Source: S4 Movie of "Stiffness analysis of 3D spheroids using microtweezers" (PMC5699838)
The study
The authors build microtweezers with two replaceable flexible cantilevers, squeeze multicellular spheroids grown from human breast cell lines (BT474, T47D and MCF10A), and track the cantilever tips optically to estimate force and stiffness.

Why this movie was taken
It is the compression recording for MCF10A, the normal epithelial breast line; S2 and S3 show the two cancer lines. A day-5 spheroid sits in liquid between two SU8 cantilevers (100 µm wide, 15 µm thick). One arm is driven by a piezo actuator in small steps (about 4.3 µm per step, 18 steps described, about 1 s apart); the other arm is fixed. The paper does not say which is which in this view. Transmitted-light image, no fluorescent marker. The boxes are software overlays: green marks the tracked tip position with the spheroid present, red the tip position at the same step in a control run without a sample. Scale bar 50 µm. No clock is printed; whether all 43 frames are compression steps is not stated.

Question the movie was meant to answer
How do the spheroid and the two cantilevers respond to stepwise closing of the tweezers, and how do tip positions compare with the no-sample control?

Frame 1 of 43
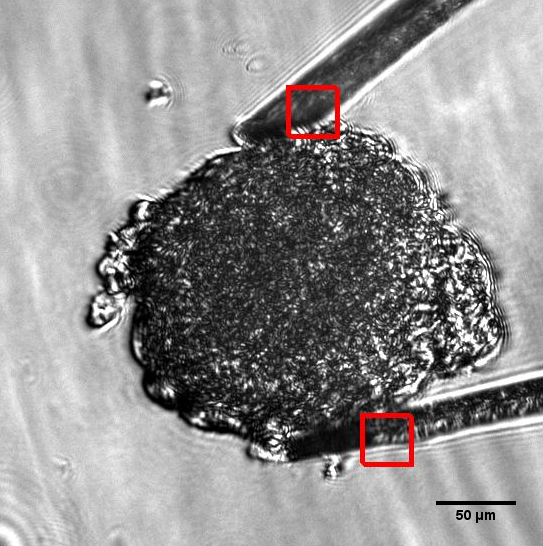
An MCF10A spheroid, a cohesive ball of non-tumour breast epithelial cells, sits between two flexible cantilevers that will squeeze it. In epithelial aggregates generally, cadherin junctions bind neighbouring cells, cortical actomyosin keeps each cell under tension, and any deposited matrix adds further support. The aggregate therefore resists fast loading elastically, while slower cell rearrangement and fluid movement let it relax. Steps about a second apart should mostly probe the elastic and early viscous response, since remodelling of junctions usually takes minutes. The less the spheroid yields, the more the arms must bend, so their tips should lag behind the no-sample control.

At this point the spheroid is roughly 230 µm across, and both arms already touch it on nearly opposite sides. Its body is many cells thick and scatters enough light to look dark, whereas the lobe between the arms' shafts passes more light and is probably thinner or looser. Rounded cells or fragments cling to the opposite margin, apparently poorly integrated and unlikely to carry much load. The spheroid shows no obvious flattening, although some preload cannot be excluded. Only the control boxes are visible; the sample boxes may lie beneath them, which would fit a shared starting position before compression.

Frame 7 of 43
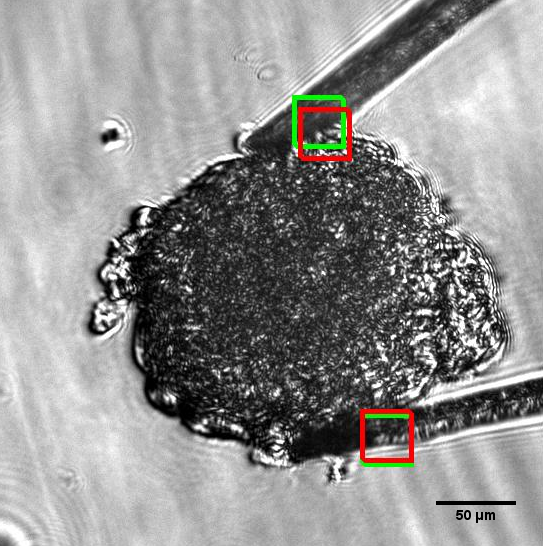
The spheroid is now under load and resists as a cohesive body from the first steps. The upper arm, apparently the driven one, has advanced about 7–8 µm, whereas its no-sample control moved about 16 µm. This gap widens gradually from frame 2, so the cells push back and bend the arm. The lower arm's tracked position stays still while its control shifts inward by 2–3 µm, a small deflection in the opposing direction. This mismatch may reflect different arm stiffness or contact geometry, or friction on the spheroid.

Most of the motion is displacement of the whole spheroid. Tissue under the upper arm, the free flank, the centre and the free base all move toward the lower arm by about 4 µm; only cells beside the lower arm's shaft stay nearly in place. The tissue itself has shortened by only about 0.5–1%, without clear sideways bulging. The upper arm moves further than the cells beneath it, so part of its travel goes into sliding or local indentation at the contact. Cells probably deform together, their junctions and tensed cortices sharing the load. No cells visibly detach. The separated boxes support the shared starting position suggested earlier.

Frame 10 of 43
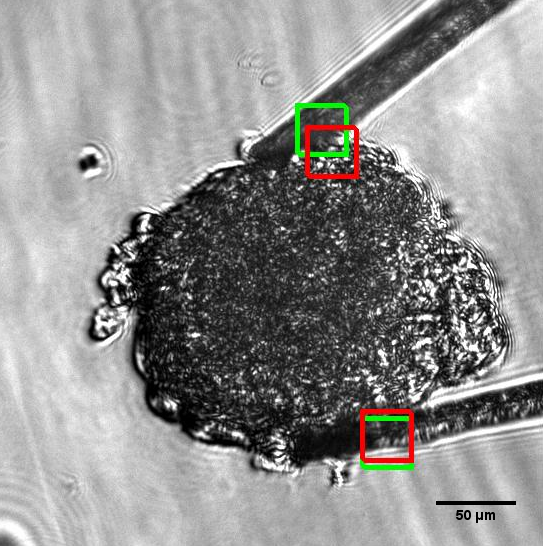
The spheroid keeps resisting in near proportion to the closing of the tweezers, and it now visibly passes the load across its full thickness. The upper arm advances about 5 µm while its no-sample control advances about 12 µm. This is roughly the same fraction as before, so the cells show no softening or abrupt yielding. The lower arm's tracked position, still until now, is pushed outward by nearly 2 µm while its control stays put. That is direct evidence that force reaches the far side.

Flank, central and free basal cells all shift about 4 µm, cells over the lower arm's end about 3 µm and those beside its shaft 1–2 µm. The spheroid is therefore mainly carried toward the lower arm and slightly tilted, because the fixed arm supports one side only. Shortening grows by less than 1%, to about 1–1.5% in total. The free sides barely widen and the loosely attached cells stay on. Intact cell–cell adhesions, with cells deforming in place, probably carry this load. Continuous loading cannot separate elastic from viscous resistance.

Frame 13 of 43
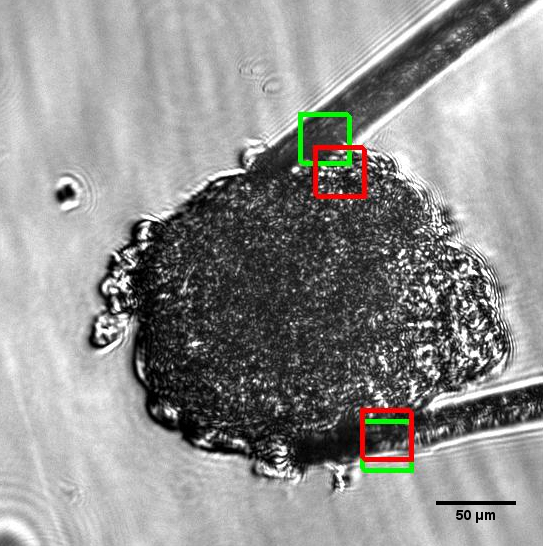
The spheroid keeps absorbing load in a nearly linear way, and more of that load now shows at its far side. The upper arm advances about 6 µm while its no-sample control advances about 13 µm, the same roughly 40–45% as before, so the aggregate shows neither sudden yielding nor obvious stiffening. The lower arm is pushed about 2 µm outward while its control drifts less than 1 µm inward, so this arm's deflection grows faster than in the previous interval, although box placement is good only to a few tenths of a micrometre.

Cells on the free flank, in the centre and at the free base all move nearly 5 µm, against 5–6 µm under the upper arm and 4 µm over the lower arm's end. Displacement of the whole body dominates, and the tissue between the contacts has shortened by only about 2–2.5% in total. At the upper arm's tip a rounded, cell-sized body becomes exposed as the arm's end slides past it; it is probably a surface cell or fragment first hidden by the arm. The free sides barely widen, and no cracks appear. Junctions and cortices probably still hold neighbours together as the cells deform in place.

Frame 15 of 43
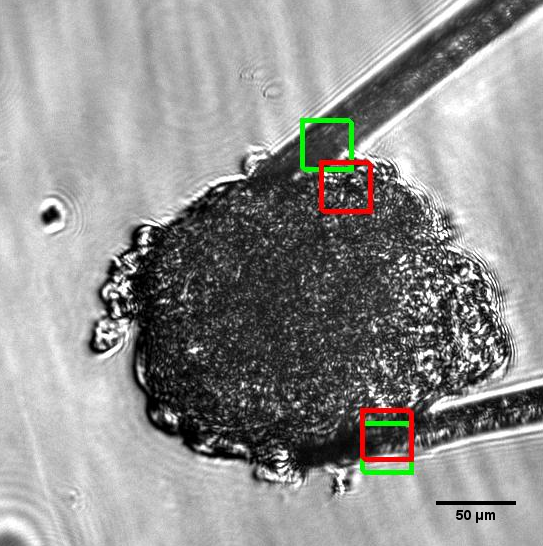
The spheroid goes on resisting as one body, and its cells share the load without yielding. The upper arm advances about 4 µm in two similar steps while its no-sample control moves about 10 µm. That fraction, about 40%, is slightly lower than before, but over so short an interval it is not firm evidence of stiffening. The lower arm is pushed out about another 1 µm while its control stays still, so the tissue keeps passing force across its width. It shortens by about another 0.5%, for roughly 2.5–3% in total.

Flank and central cells both shift about 3 µm, tissue under the upper arm nearly 4 µm, cells over the lower arm's end 2.6 µm and those beside its shaft about 2 µm. The offset contacts therefore tilt and carry the spheroid as well as squeezing it. The clinging cells ride along while a free particle drifts separately through the medium, so they are evidently attached. Junctions and cortical tension probably keep neighbours together, with no visible rearrangement.

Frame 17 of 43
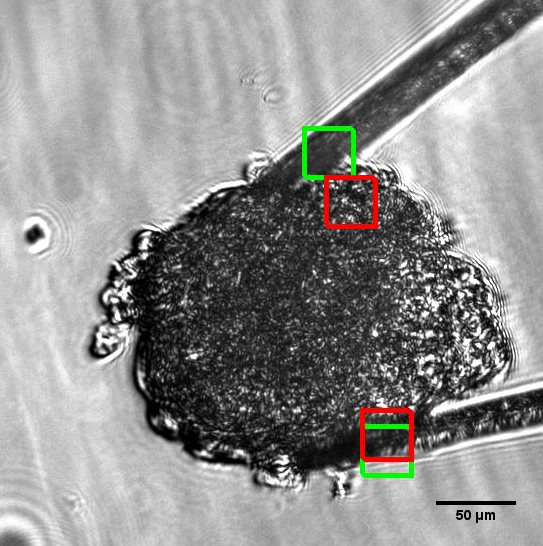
The spheroid keeps bearing load across its whole width without yielding or clearly stiffening. The upper arm advances about 5 µm while its no-sample control advances nearly 10 µm. That fraction, about half, means the slight dip last time was probably step-to-step scatter. The lower arm is pushed out nearly 2 µm against a still control, mostly in the second step. The tissue shortens by a little over 0.5%, to roughly 3–4% in total.

The arms now lag their controls by about 33 µm (upper) and 10 µm (lower). Opposing forces should nearly balance in slow squeezing, so this inequality more likely reflects different arm stiffness or contact geometry than uneven resistance by the cells.

Flank and central cells and the clinging cells move about 3 µm with the body, without visible tearing or neighbour exchange. Intact junctions and tensed cortices probably let the cells deform together; fluid loss remains unresolved.

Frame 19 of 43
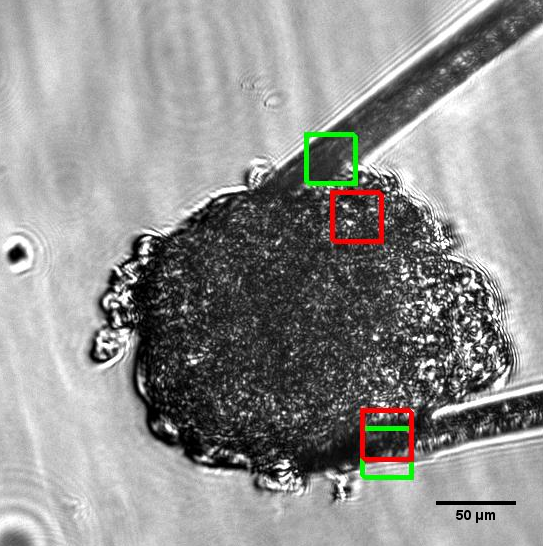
The spheroid is still pushing back as one coherent body at its greatest compression so far. The upper arm advances about 4 µm while its no-sample control advances about 10 µm. That is roughly 40%, back within the earlier range, so the higher value last time was probably scatter rather than softening. The lower arm yields about another 1 µm outward against a still control, leaving the tissue about 0.5% shorter, or around 4% in total.

The arms now lag their controls by about 40 and 11 µm. The cells under the upper arm descend with it by nearly 4 µm, while the flank, the clinging cells and the centre follow by about 3 µm and cells over the lower arm's end by 2.5 µm. This small gradient on a large shared motion fits mild compression plus displacement. No crack, bulge or neighbour exchange is visible. Junctions and cortical tension probably still distribute the load, with little time for remodelling. If every interval was one step, this completes the 18 described. Loading has been continuous, so relaxation has had no chance to show.

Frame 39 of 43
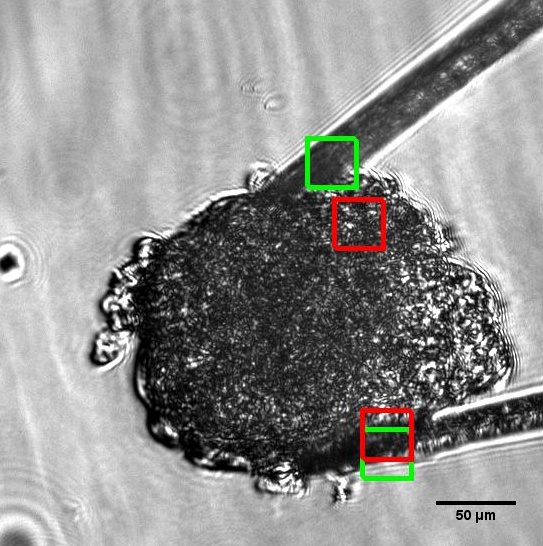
The spheroid takes one more closing step beyond frame 19 and is still bearing the load. Between these frames the recording starts over: frames 20–38 are exact repeats of frames 1–19. The apparent release at frame 20 is therefore a replay, so it shows neither reopening nor recovery of the tissue. Frame 39 is the next new stage, the twentieth, which also means loading goes beyond the 18 steps described.

Over this single step the upper arm advances nearly 3 µm, about 60% of its control's 4.6 µm, and the lower arm yields less than 1 µm. Cells of the flank and centre move nearly 2 µm with the body, and the tissue shortens slightly, to 4–5% in total. The arms lag their controls by about 41 and 11–12 µm. The higher fraction is close to earlier scatter and is no evidence of creep, because no waiting time separates the two stages.

Surface and clinging cells keep their neighbours, without visible tearing, probably because adhesions and cortical tension remain intact.

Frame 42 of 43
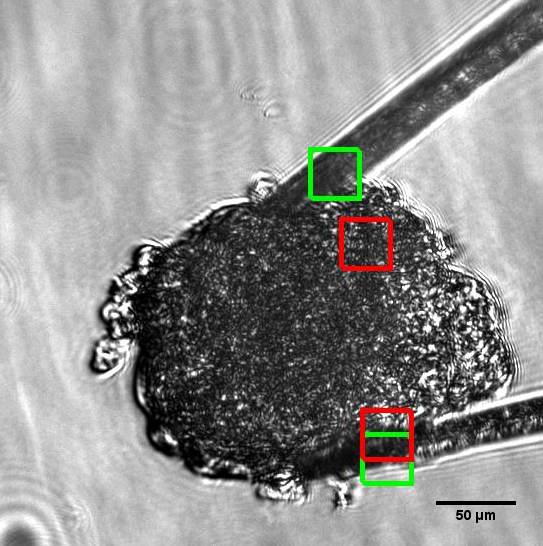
The spheroid is squeezed through three further closing steps and resists much as before. The no-sample control for the upper arm advances nearly 14 µm, while the loaded arm advances about 7 µm, half as far. The steps are of the same size as those before frame 39, so this is one uninterrupted closing ramp, and the tissue shows no late softening or stiffening.

The lower arm is pushed out about 3 µm against a still control. The arms now lag their controls by about 48 and 15 µm, the greatest load seen so far. Tissue between the contacts is nearly another 1% shorter, or about 5–6% in total.

Flank, central and free basal cells all move about 5 µm toward the lower arm, those over its end about 4 µm, with little widening, tearing or neighbour exchange. The paler lobe settles toward the lower arm's shaft, so the wedge of medium between them has narrowed and more tissue rests on that arm. Intact junctions and tensed cortices probably still spread the load; fluid loss or out-of-plane spreading remains possible.

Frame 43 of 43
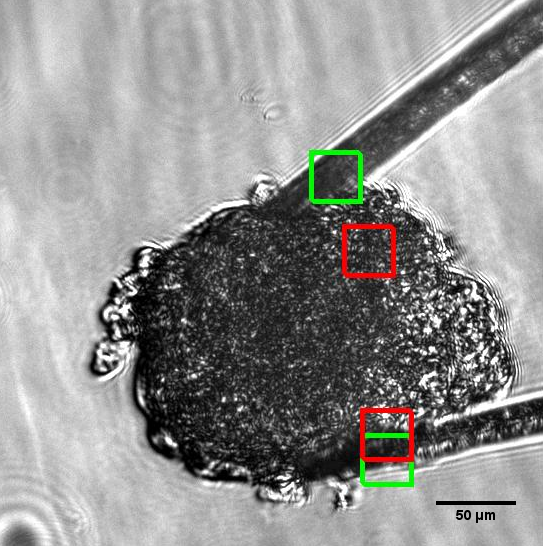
The spheroid meets one more closing step with the same graded resistance, and the movie ends with the tissue still under load. The no-sample control for the upper arm advances about 4 µm while the loaded arm advances about 2 µm, nearly half and within the usual range. The lower arm is pushed out by nearly 1 µm against a still control. The tissue shortens by only about another 0.2%, to about 5–6% in total, and the arms lag their controls by about 51 and 15–16 µm.

The flank and clinging cells shift about 1 µm toward the lower arm with their neighbours, without tearing or obvious bulging. Over the whole ramp the body has been carried nearly 30 µm toward the lower arm, several times further than it has shortened. This MCF10A aggregate shows no abrupt yielding, probably because its junctions and tensed cortices spread the strain among many cells. Without a hold or a release, the recording cannot show how much of this deformation is elastic, viscous or due to fluid loss.

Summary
MCF10A cells form a cohesive spheroid. Adhesions and actomyosin cortices, known to support epithelial aggregates but not imaged here, probably spread load between neighbours. At frame 1 both arms touch the roughly 230 µm body without obvious flattening. The spheroid resists from the first steps: by frame 10 (nominally 9 s) the upper arm lags its control by about 16 µm, and force reaches the lower arm. By frame 17 the lag is about 33 µm and the tissue is 3–4% shorter. By frame 43 the lags are 51 and 15–16 µm and the tissue is about 5–6% shorter, while the whole body has been carried nearly 30 µm toward the lower arm and tilted by 1–2°.

The movie holds 24 distinct stages, not 43: frames 20–38 exactly repeat frames 1–19, and frame 39 continues from frame 19. The reset at frame 20 is a replay. Loading is one closing ramp, and neither hold nor recovery was recorded. The cells move with their neighbours throughout, without visible tearing or abrupt yielding.

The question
The movie answers this well for one spheroid. By frame 43 the upper arm has advanced about 43 µm against 94 µm without a sample. The lower arm has moved 12–13 µm outward, while its control moved about 3 µm inward. The upper arm's cumulative travel stays near 44–46% of control at frames 10, 17, 39 and 43, so resistance grows almost proportionally with closing. Frames 1, 10, 17 and 43 show this best. The tracked tips converge by about 28 µm, but cells between the contacts shorten by only about 11 µm. The rest probably reflects tilting, local indentation and sliding at the contacts, so tip convergence overstates the mean tissue strain.

In the cancer-line movies, each with 18 stages shown twice, the driven tip reaches about 85–90% of its control. MCF10A therefore bends its arm much more, which fits a stiffer aggregate if the cantilevers are comparable. Another study cites 1250 ± 320 Pa for MCF10A spheroids in microtweezers and measured about 770 Pa by aspiration (PMC10045894). Stiffness cannot be read from this movie without spring constants and contact geometry.

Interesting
1. The body shortens by about 5% and widens by about 2.5% in view, the ratio expected if it deforms at nearly constant volume. This weakens the case for large fluid loss. Confidence is moderate for the measurement, low for the cause, since depth is unseen. Light-sheet volume imaging with an extracellular dye would test it.

2. The paler lobe sinks toward the lower arm's shaft, and the contact lengthens by roughly 15 µm. Growing contact could mask or mimic a change in tissue stiffness. The lobe may be thinner or looser tissue; confidence in that is low, since transmitted light mixes thickness with packing. Strain mapping with nuclear, E-cadherin and matrix labels would help.

3. The rounded clinging cells travel with the flank while a free particle drifts past, so they are attached (fairly confident). Another rounded, cell-sized body is gradually exposed at the upper arm's tip and moves with the tissue there. They could be extruded, dying or late-joining cells, and the second could be debris. Viability and caspase stains with E-cadherin labelling would distinguish these.

